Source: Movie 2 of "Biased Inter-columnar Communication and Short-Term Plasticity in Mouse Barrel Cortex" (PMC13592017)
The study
The authors cut 200 µm slices of mouse somatosensory cortex, stimulate one site electrically and image voltage in layer 4 (L4) excitatory neurons, to study how activity passes between layers and barrels.

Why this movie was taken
It shows a slice stimulated in layer 2/3 (L2/3); a companion movie shows L4 stimulation. Scnn1a-Cre drives the voltage sensor hVOS in neurons with cell bodies in L4 and processes reaching L2/3. hVOS fluorescence falls on depolarization, so downward traces mean depolarization. Left: ΔF/F heat map (black/blue low, red high, 0.15% marked), with the resting fluorescence image at the end; a star marks the stimulation site. Circles: stimulated (home) barrel L4 blue, L2/3 green; neighbor barrel L4 orange, L2/3 red. Right: traces in matching colours, stimulus at the dashed line (0 ms). Camera rate 2 kHz; displayed traces in the study are five-trial averages. Maps are said to run from just before to 10 ms after stimulation; the trace axis spans -20 to 40 ms. Slice plane and drug condition are not stated. Scale bar 100 µm.

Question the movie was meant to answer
After L2/3 stimulation, where and when do voltage changes appear in the two layers and two barrels, and what is their time course?

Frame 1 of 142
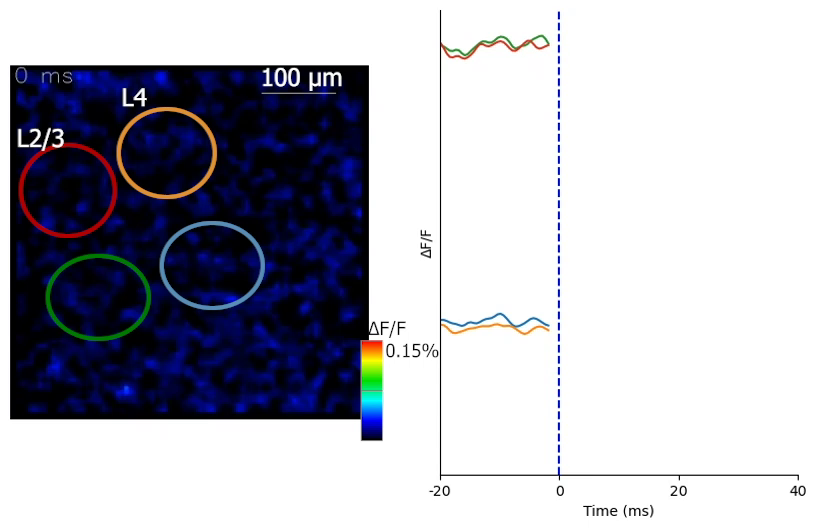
The field holds two neighbouring barrel columns, each sampled in L4 and in L2/3. Scnn1a-Cre places hVOS in L4 excitatory neurons, so the L2/3 signal should come from the processes these cells send upward, mostly axons, and not from L2/3 pyramidal cells, which are unlabelled. In hVOS, a membrane-anchored fluorescent protein is quenched more strongly when depolarization shifts a mobile absorber within the membrane, so fluorescence falls within a millisecond or so.

In other work, thalamic input excites L4 neurons, which excite one another within their barrel and drive L2/3 above. L2/3 pyramidal axons then spread sideways between columns. Stimulating L2/3 therefore tests travel against the main current. The shock could fire L4 axons directly and send spikes back to their somata, or recruit L2/3 neurons whose synapses depolarize L4 cells at home or next door. Latency and duration should help separate these routes.

For now the labelled population shows no coordinated response. All four traces, which stop about 2 ms before the stimulus, only ripple around baseline, and the weak patches in the map follow neither layer nor barrel. These are probably mostly recording noise; sparse or unsynchronized activity would be lost in averaging.

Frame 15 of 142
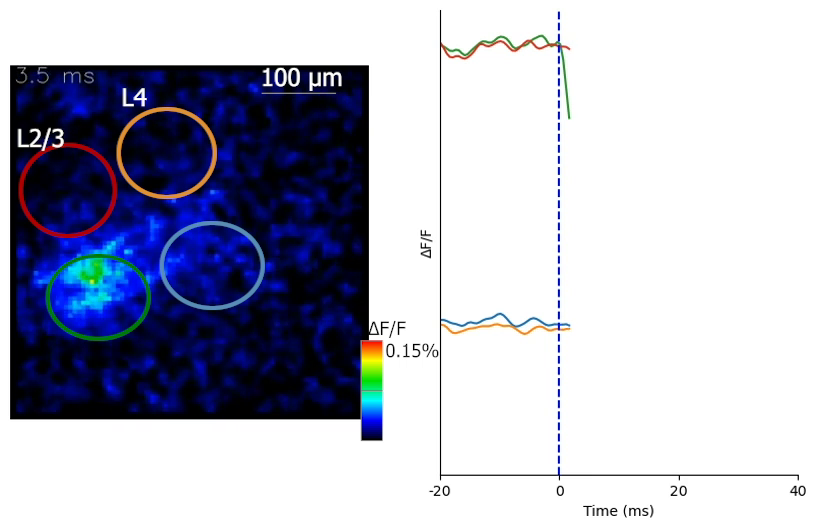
The shock has depolarized L4-cell processes in the home barrel's L2/3. Signal appears there around stimulus onset, strengthens, and by about 1.7 ms after the shock the home L2/3 trace has plunged while the other three stay near baseline. This is so early that the first component is probably direct electrical excitation of labelled axons, plus any L4 dendrites reaching this layer, rather than synaptic; smoothing limits how exactly onset can be read.

Over the last half millisecond the hotspot barely intensifies, but weak depolarization extends toward home L4 and along the border with the neighbouring column. The home L4 average has not yet fallen, so few of its cells, or only some of their processes, are involved. Home L4 lies roughly 160 µm away, and thin cortical axons typically conduct at a few tenths of a metre per second, so back-propagating axonal spikes could arrive about now. Monosynaptic input from L2/3 pyramidal cells is less likely, because their contacts onto L4 spiny neurons are extremely rare in other work (PMC3394394). Neither neighbour region shows a clear response.

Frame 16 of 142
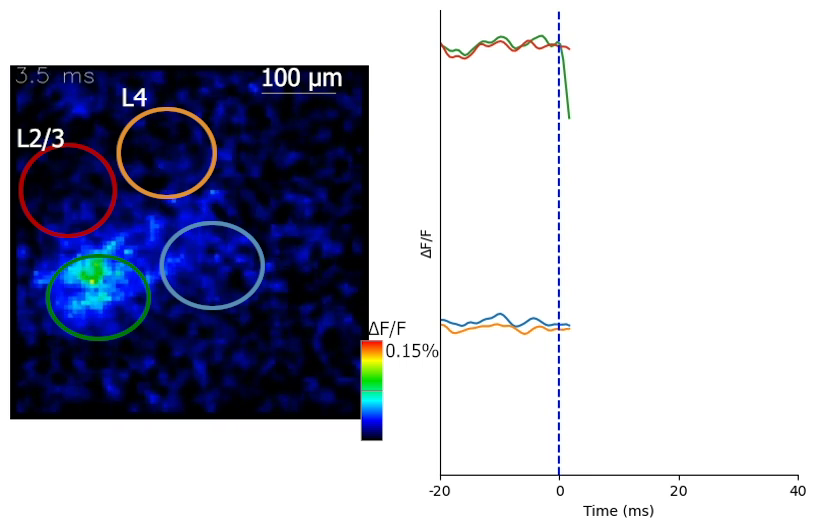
The system did not visibly change: the map, all four traces and the clock (3.5 ms) match the previous frame, so this is the same sample shown again. It tells us nothing new about whether depolarization of the L4-cell processes in home L2/3 is levelling off, and the unchanged hotspot should not be read as a plateau. The clock seems to count from about 2 ms before the shock, which puts this moment at roughly 1.5 ms after it, in line with the end of the traces. The choice between axonal spikes running back to L4 and early synaptic input therefore remains open.

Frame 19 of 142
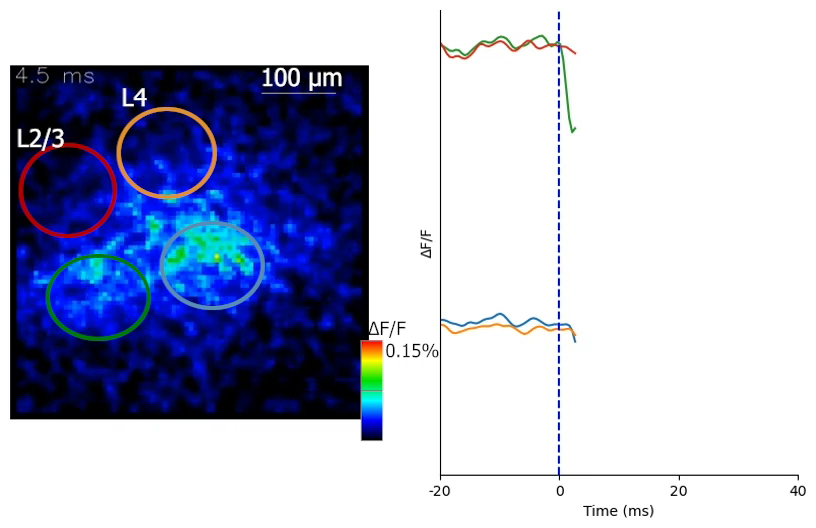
L4 neurons of the home barrel are now depolarizing together while their processes in L2/3 pass their peak, so activity has reached L4 about 2 ms after it began in L2/3. Home L4 first shows scattered patches about 2 ms after the shock, then fills in over the next half millisecond, mostly on the side facing the neighbor, and its trace turns down. Meanwhile the L2/3 hotspot fades and its trace bottoms out; the trace lags the map by nearly a millisecond, so absolute times are uncertain.

The fast L2/3 onset suits axonal spikes fired directly by the shock. The L4 delay leaves room for more than those spikes running back about 160 µm, which at a few tenths of a metre per second would take roughly half a millisecond. They could also invade the same cells' collaterals within L4 and excite other L4 neurons there, which the rapid filling-in would suit. Input from L2/3 pyramidal cells cannot be excluded, though their contacts onto L4 spiny neurons are extremely rare in other work (PMC3394394).

Weak depolarization also crosses the border zone to the near edge of neighbor L4, whose trace dips slightly. Neighbor L2/3 shows at most a faint signal on its L4-facing edge; its small downward drift is within baseline ripple.

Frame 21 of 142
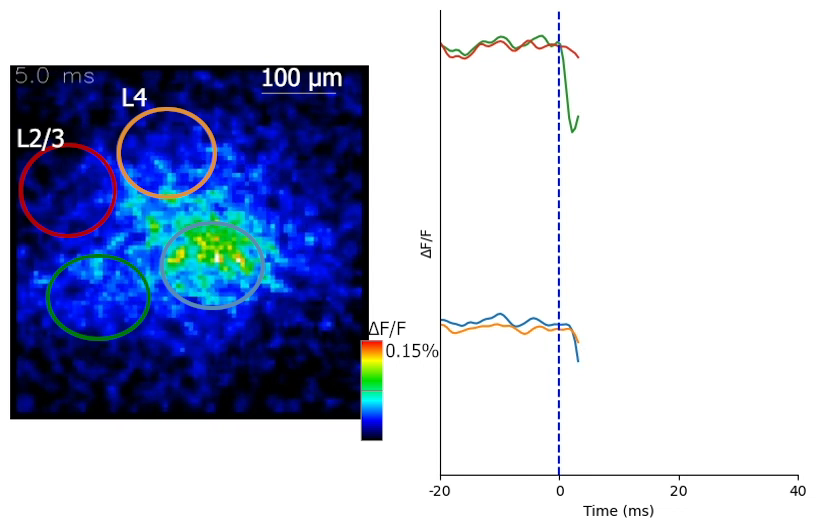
Home L4 neurons are depolarizing further although the shock-driven signal in L2/3 has passed its peak, so the L4 response is now growing on its own rather than following L2/3. In half a millisecond, to about 3 ms after the shock, the home L4 trace roughly doubles its drop, while the L2/3 trace climbs back by about an eighth and its hotspot fades. Within L4, the patches that lit first intensify in place and weaker signal fills the rest of the barrel, more like local build-up than a wave sweeping through.

A single synchronous volley of spikes running back from L2/3 should be brief, so this growth favours added synaptic excitation. L4 cells exciting one another through local collaterals is the likeliest source, since in other work they are densely interconnected and receive little input from other cortical layers (PMC3394394). Staggered spike arrival could still contribute.

Depolarization also strengthens across the border zone and into the near part of neighbor L4, whose trace now dips more clearly. That could be cells or processes there, with some scattered light from home L4. The L4-facing side of neighbor L2/3 also begins to light weakly, although its trace has only reached the edge of its baseline range.

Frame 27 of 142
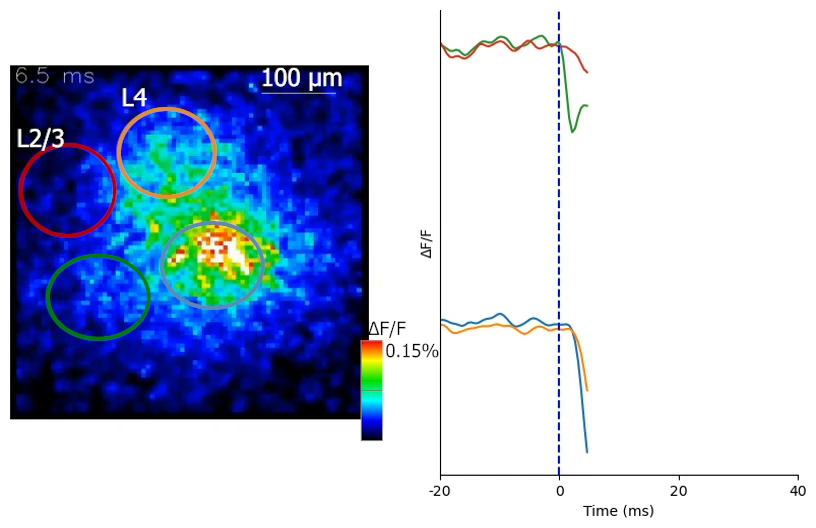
Excitation is now recruiting L4 of the neighbor barrel while still building at home. Between about 3 and 4.5 ms after the shock, the home L4 drop more than triples. The steady growth strengthens the case for synaptic drive, probably between L4 cells, over one antidromic volley. The hottest patches reach the top of the display range, so any further growth there would not show.

In neighbor L4, depolarization fills in from the near edge inward, about half a millisecond behind home. Its response grows from roughly a third to half of home's, so scattered light alone cannot explain it. The continuous bridge across the border would fit direct L4-to-L4 excitation, and in other work a small fraction of L4 spiny axons do enter the neighbouring barrel (PMC3394394). The lag is short for a conducted spike plus a synapse, however, so axons fired by the shock may be driving both barrels nearly in parallel.

Home L2/3 stops repolarizing with almost three-quarters of its peak drop left, perhaps because L4 spikes now travel up these axons, adding to residual depolarization. Neighbor L2/3 drops clearly below its baseline range, mainly on its L4-facing side, and does so alongside neighbor L4 rather than after it.

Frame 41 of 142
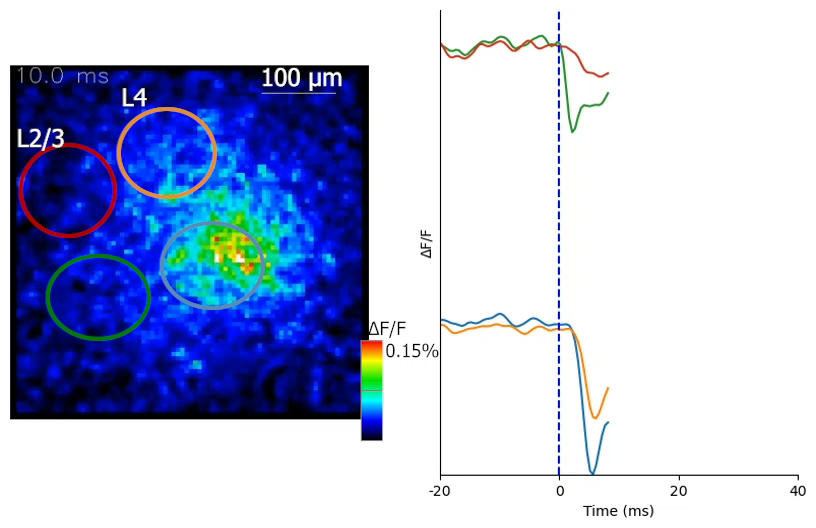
L4 excitation crests and then collapses in both barrels, so recruitment gives way to repolarization within a few milliseconds. Home L4 peaks about 5.5 ms after the shock and neighbor L4 roughly half a millisecond later. By 8 ms each trace has recovered about a third of its drop. Synaptic currents are probably decaying while potassium conductances, and perhaps inhibition from unlabelled interneurons, pull the cells back. Neither trace shows hyperpolarization that would demonstrate inhibition.

The bridge fades most on the map, while the two barrels lose similar fractions of their signal. Within home L4 the loss is uneven: the side facing L2/3 fades most and the deep side best keeps its depolarization, suggesting that local excitation there is stronger or longer-lasting. Deep patches begin to brighten slightly as the home recovery slows at the end, but that is too brief to call renewed drive.

Home L2/3 stays on its shelf through the L4 peak, then resumes repolarizing, as L4 spikes ascending these axons or residual depolarization could produce. Neighbor L2/3 forms a broad, shallow trough from about 4.5 to 8 ms. It had nearly reached this level before its own L4 crested, and its lowest point near 7 ms differs from the rest by less than baseline ripple, so the layers show no clear order there.

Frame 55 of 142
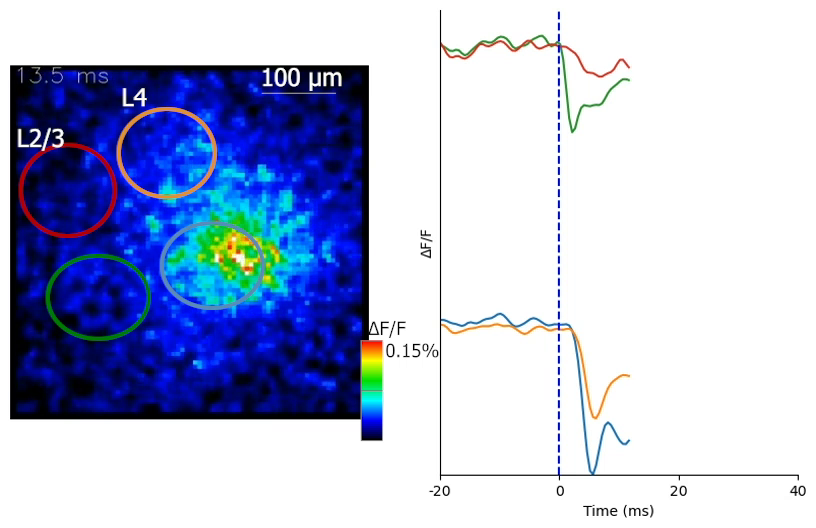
Home L4 neurons depolarize a second time, so the first crest was not the end of activity in this barrel. Their trace recovers until about 8 ms after the shock, then falls again to a smaller trough near 11 ms, about four-fifths of the first. The slowing noted earlier was the turn into this second phase. The reversal exceeds baseline ripple, and the map agrees: the deep side of the barrel strengthens until about 10 ms, then eases slightly.

The second phase does not repeat the first in place. The deep side regains about its first-crest strength, whereas the part facing L2/3 stays near two-thirds of its own, so the active centre now lies roughly 20-25 µm deeper. A subset of L4 cells reverberating through mutual synapses could do this; in other work these synapses carry a large NMDA-receptor component that could sustain it (PMC5210381). Delayed input, perhaps from deeper layers, or waning inhibition after the first crest, could also contribute.

Neighbor L4 forms no second peak; it repolarizes to about half its peak, then levels off, so the second phase is too weak or local to re-excite it fully, though it may help hold it there. Home L2/3 also keeps recovering, then levels off; neighbor L2/3's late wobble is no larger than baseline ripple.

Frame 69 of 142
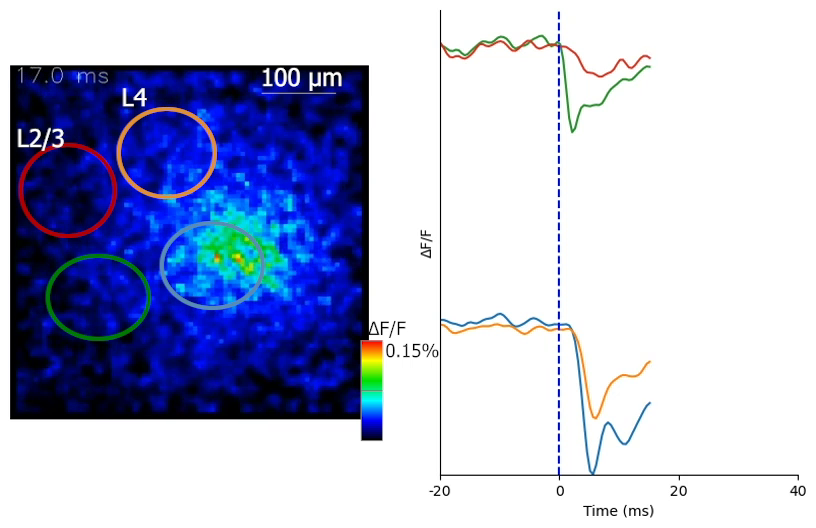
Home L4 excitation is now dying out, so the second depolarization was a single extra phase and has not sustained itself. From its trough near 11 ms, the home trace climbs until, at 15 ms, a little over half the first peak's drop remains. The deep core shrinks and dims in place as weaker signal around it fades, without moving toward another barrel or layer, as expected if local recurrent firing is failing.

This recovery runs at roughly half the speed of the one after the first crest. Less synchronous firing and slow synaptic current, perhaps through NMDA receptors, could explain that, though averaging trials with varied timing could also smooth it.

Neighbor L4 stays on its shelf until about 13 ms, then resumes repolarizing, after home has turned. Home's second phase may therefore have supplied weak excitation that held the neighbor up without a new peak. Home L2/3 drifts to within about a quarter of its peak drop; neighbor L2/3 still wobbles slightly below baseline.

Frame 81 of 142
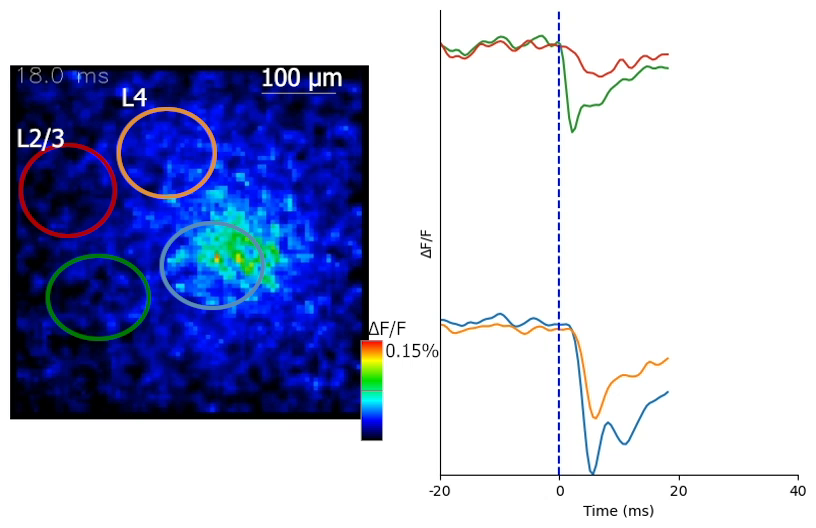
Home L4 neurons repolarize more slowly, with no sign of a third phase. From 15 to about 18 ms after the shock their trace recovers only from a little over half to somewhat under half of the first peak's drop, a little over a third of its pace just before. The deep core in home L4 dims slightly in place until the map stops at 18.0 ms on its clock, about 16 ms after the shock; its unchanged appearance after that is a held image, not persistent firing.

The slowing would suit decaying NMDA-receptor current, scattered late firing and passive discharge of the membrane. Slow baseline drift could add to it, but a drift common to all regions would not explain why home L4 remains the most displaced.

Neighbor L4 pauses, then edges up, with about a third of its peak drop left. Home L2/3 has levelled at about a quarter of its peak drop, while neighbor L2/3 is back within baseline ripple.

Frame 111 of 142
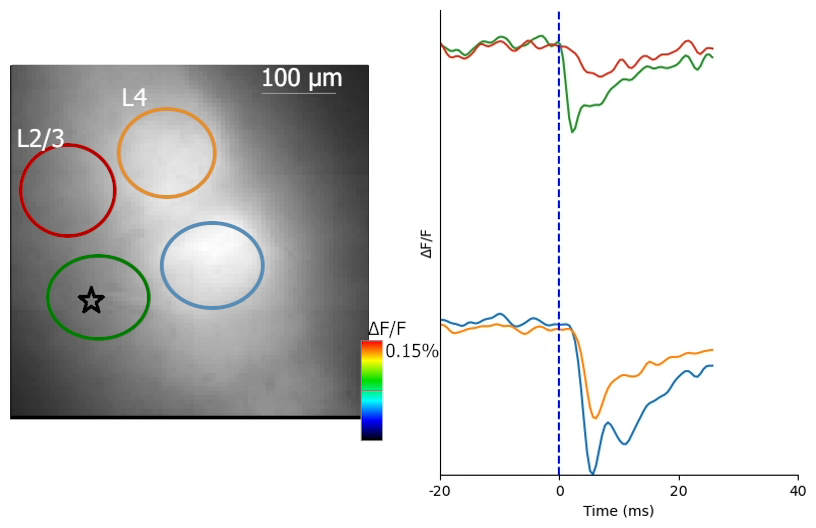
Home L4 neurons keep repolarizing, with no third phase and no renewed spread that the traces can show. From 18 to about 21 ms after the shock their trace recovers from nearly half to about a third of the first peak's drop, faster than just before, then slows into a tail. The small dip near 23 ms appears in both L2/3 traces too and is within baseline ripple. By 26 ms home L4 retains nearly 30% of its peak drop and neighbor L4 about a quarter, as slow synaptic current, membrane discharge or baseline drift could produce. Home L2/3 holds somewhat under a fifth of its peak, just outside baseline ripple, and neighbor L2/3 is at baseline.

The resting image now shows where hVOS sits: strongest in the two L4 barrels, weaker in L2/3, as expected from labelled L4 somata and thinner upward processes. Labelled membrane also spans the border, so the bridge could arise there. The star lies inside home L2/3, about 30 µm from the centre of the earliest signal, which was on its neighbor-facing side; that is close enough to support direct excitation. Because ΔF/F corrects for brightness, the response core is unlikely to reflect dense label alone.

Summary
Labelled L4 excitatory neurons report voltage in their somata and dendrites in L4 and in processes, probably mostly axons, reaching L2/3. The shock depolarized those processes in home L2/3 almost at once, peaking near 2 ms, too early to be mainly synaptic. Home L4 followed from about 2 ms and kept growing after the L2/3 peak, so spikes running back to the somata may have started the response, but synaptic excitation, probably between L4 cells, built it. Depolarization crossed the labelled border into neighbor L4, which lagged by only about half a millisecond. Home L4 peaked near 5.5 ms and neighbor L4 near 6 ms, at roughly 60% of home's size. Neighbor L2/3 gave a small, broad response from about 4.5 to 8 ms, mainly on its L4-facing side. Home L4 depolarized again, with a trough near 11 ms, now centred on its deep side, while neighbor L4 only paused in its recovery. When the traces end near 33 ms, home L4 keeps about a quarter of its peak drop, neighbor L4 and home L2/3 about a sixth, and neighbor L2/3 is at baseline.

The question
The movie answers where and when clearly for labelled L4-cell membrane, but only partly for the circuit. Depolarization appeared first in home L2/3 (frame 15), then home L4 with a weak edge in neighbor L4 (19), then across neighbor L4 and weakly in neighbor L2/3 (21–27). Home L2/3 was fast, with a shelf and slow recovery; home L4 was large and two-phased; neighbor L4 was smaller with one peak; neighbor L2/3 was small and broad (41–111). The traces lag the maps by nearly a millisecond, and smoothing and averaging blur onsets further, so relative times are safer than absolute ones. Unlabelled L2/3 pyramidal cells and interneurons are invisible, so the route between barrels remains unproven.

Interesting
1. Home L4 depolarizes twice, and the second phase sits about 20–25 µm deeper: the deep side regains its first strength while the part facing L2/3 does not. Recurrent excitation in a subset of cells, delayed input from deeper layers or waning inhibition could cause this. I am confident of the second phase and its shift in this averaged recording, but unsure of cause or repeatability. Single trials, NMDA- or GABA-receptor blockers and whole-cell recordings would help.

2. Depolarization bridges the border between the L4 barrels, and the neighbor's half-rise trails home's by only about 0.4 ms. In the companion movie of L4 stimulation, neighbor L4 instead trails by about 2.6 ms and lights as a separate patch across a dim gap. That argues against scattered light as the whole explanation, and suggests that L2/3 stimulation drives the two barrels nearly in parallel rather than one through the other. In other work only a small fraction of L4 spiny axons enter the next barrel, and L2/3 contacts onto L4 spiny neurons are extremely rare (PMC3394394), so the route is puzzling. Confidence is moderate, because these are different slices. A cut through the L4 border, compared with one confined to L2/3, would test it.

3. Home L2/3 holds a shelf through home L4's peak, which L4 spikes ascending their axons could explain. Neighbor L2/3 gives no such support: it rises no later than its own L4, and its lowest point is lost in noise. Confidence is low, because the home shelf could be residual depolarization. Silencing L4 somata locally, or imaging hVOS in L2/3 pyramidal cells, would separate these.

